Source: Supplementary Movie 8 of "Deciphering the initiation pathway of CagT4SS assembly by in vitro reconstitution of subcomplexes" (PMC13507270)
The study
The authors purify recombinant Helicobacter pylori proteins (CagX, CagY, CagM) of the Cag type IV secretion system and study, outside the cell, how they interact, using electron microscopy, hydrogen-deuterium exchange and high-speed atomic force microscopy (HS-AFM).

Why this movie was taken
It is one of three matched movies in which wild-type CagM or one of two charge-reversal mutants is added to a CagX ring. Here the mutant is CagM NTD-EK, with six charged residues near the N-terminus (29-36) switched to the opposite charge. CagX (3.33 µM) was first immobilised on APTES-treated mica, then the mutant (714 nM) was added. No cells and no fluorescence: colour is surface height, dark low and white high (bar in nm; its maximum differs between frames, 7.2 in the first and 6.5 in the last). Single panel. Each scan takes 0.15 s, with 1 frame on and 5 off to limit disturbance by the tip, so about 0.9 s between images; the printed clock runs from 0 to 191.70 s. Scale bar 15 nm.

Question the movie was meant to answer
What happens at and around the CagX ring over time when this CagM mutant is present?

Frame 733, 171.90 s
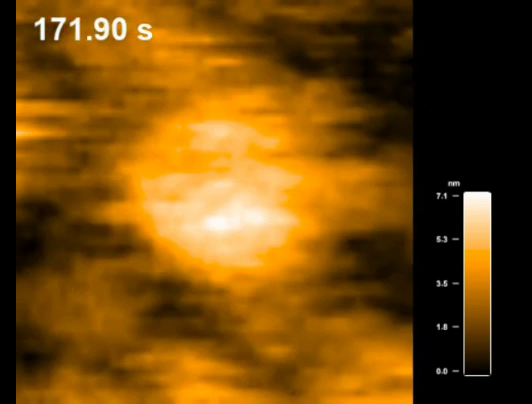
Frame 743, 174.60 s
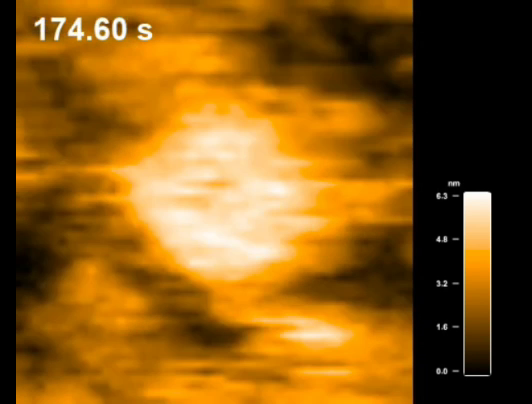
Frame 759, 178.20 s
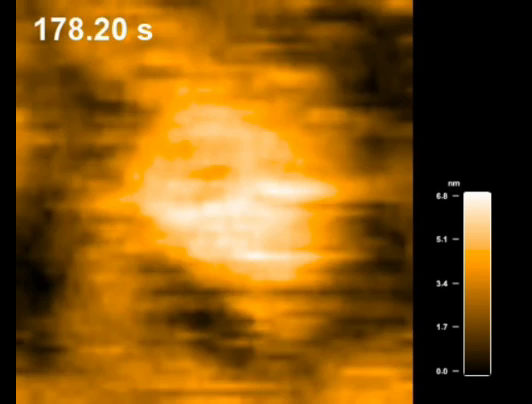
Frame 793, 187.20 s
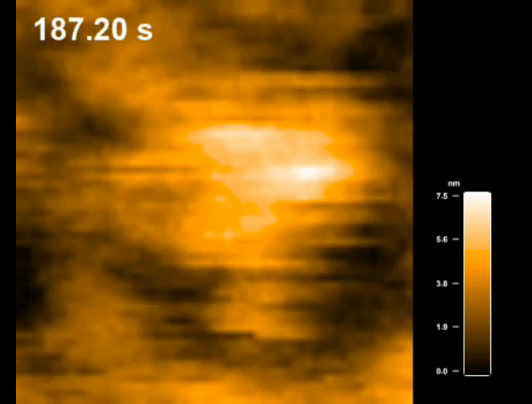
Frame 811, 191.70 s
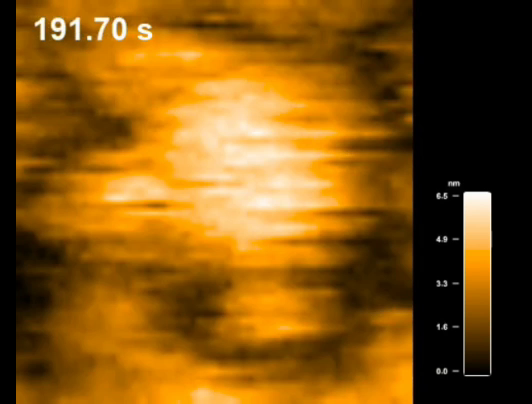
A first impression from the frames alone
The ring opens, loses its lower-left part from that place, and rounds up again about 4-5 nm away. Frames: the left wall parts at about 181.8 s. From 185.4 s the lower-left quadrant is low, and it stays low to 191.7 s while the remaining body becomes compact and rounded, about 21-22 nm across. Low surface features beneath the ring do not move with it, so plain stage drift is unlikely. Between 1.8 and 4.5 s, by contrast, the ring and the low particle below it shift together, as drift should look. Inference: either CagX subunits left and the open ring re-closed as a smaller oligomer, which would mean flexible stoichiometry, or the whole ring slid or tilted on the mica. Re-closure would be the more unusual result.

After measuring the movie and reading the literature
One worn protein ring opens, then collapses sideways
In one ring of protein, once in the movie, the left side opens for about four seconds and then the mass gathers about 4 nm to the upper right with most of its volume kept; a fragile ring collapsing on the surface explains this better than a closed smaller ring, but loss of a few subunits cannot be ruled out.

Two limits first. The figure of the paper that shows this experiment, Fig. 3f, could not be opened. And the event is one event in one ring, so its cause cannot be tested here.

The event itself is real. The ring of CagX with mutant CagM is open to the left in four of four scans from 181.8 to 184.5 s. In the next scan the lower-left empties and stays low: 3.4 nm before, 1.7 nm after, with none of the 202 earlier scans below 2.87 nm. The centre ends 4.4 nm away, up and to the right. The surface around it does not move, while the same method recovers true drift and an injected shift. The body moved 5.2 nm against the surface; no window outside the event in this movie exceeds 3.1 nm, and none in Movies 7 and 9 exceeds 1.5 nm.

What happened to the protein is less certain. The lower-left half lost 373 nm3 and the upper-right half gained 300 nm3, so most of the mass stayed and gathered on one side. The total fell 3 to 6% depending on the region, and swings of 14% occur elsewhere in the movie. Several measurements go against a simple move. Trailing edges retreated about 4 nm but leading edges advanced only about 2 nm, the top edge stood still during the jump, and the area at 2.5 nm fell by 12%. At 2.0 nm it did not fall. A rigid slide fits poorly. I therefore favour collapse of an open ring toward its intact side (about 50%), with modest loss of material as a serious rival (about 30%). No pore is resolved in the last six scans, so a smaller closed ring is not shown.

Tip contact as the trigger is inferred. The source shows a CagX ring opening into a C under continuous scanning and blames the tip (Suppl. Fig. 22), and its Methods call these rings fragile. Movie 10 repeats the opening but not the displacement. Movies 7 and 9 are too short to test a late event.

Ring opening by HS-AFM is known in perforin-2 and ClpB, tip disturbance is known, and variable ring size of CagX-CagY is in the source. What remains new is one sideways collapse over a fixed surface. It is a caution about late scans of this movie, not evidence of changing stoichiometry.

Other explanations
1. Some material left the lower-left and the rest contracted: about 30%. For: the outline asymmetry, area and tracked-volume falls above. Against: upper-right height rises 3.1 to 3.7 nm, the upper-right half gains 300 nm3, fixed-disc change p=0.15, and the fall lies within ordinary swings. A loss of 5-10% is below what this movie can resolve.
2. Whole-ring slide without change of shape: about 7%. For: translation by (-3.7, +1.7) nm fits better than no move, 0.72 against 0.91 nm. Against: split halves of one state differ by only 0.43-0.51 nm; leading and trailing edges move unequally.
3. Loss at lower-left with new CagM NTD-EK landing at upper-right: about 7%. For: the mutant is in solution. Against: would need two near-balanced events within about one scan. Height cannot separate it.
4. Re-closure as a smaller closed ring: about 4%. For: compact body, 24.0 to 22.5 nm. Against: no pore resolved after 187 s; the smaller area is already there while the ring is open.
5. Drift, splice or tip-shape change: about 2%. Surface registers at zero and panel edges are constant at the scans sampled. Against me: surface correlation across the event is 0.79, lower than the 0.88-0.96 of other late block pairs, so some surface or tip change is possible.

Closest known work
Nearest: PMC13507270 (source, opened). Same: CagX ring on APTES-mica opens into a C and loses shape under HS-AFM. Differs: no sideways gathering of the body over a fixed surface is described. That single event is all that is left as new.
PMC9418332 (opened, passages): perforin-2 rings open at 1.8 per s; acid-driven, different protein.
PMC5984625 (opened, passages): ClpB rings interchange between closed and open forms, ATP-driven; re-closing of an open ring is already known by HS-AFM.
PMC7496922 (opened, passages): scanning disrupts even streptavidin-biotin and may alter molecular motion; different system.
PMC5684232 (opened, passages): alpha7 double rings on APTES-mica wobble; authors blame complete dissociation on the tip.

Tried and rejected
My first wording, that the body was mainly re-seated by sliding, was weakened by the outline test: unequal edge motion. Connected-mask volume was unreliable because masks merged with neighbours. The 40 px centre jump reported for Movie 7 is not a body displacement: relative to the surface no window exceeds 1.5 nm. Stage drift was rejected with two positive controls. Rigid translation fits poorly. p values treat scans of one ring as independent and are generous.

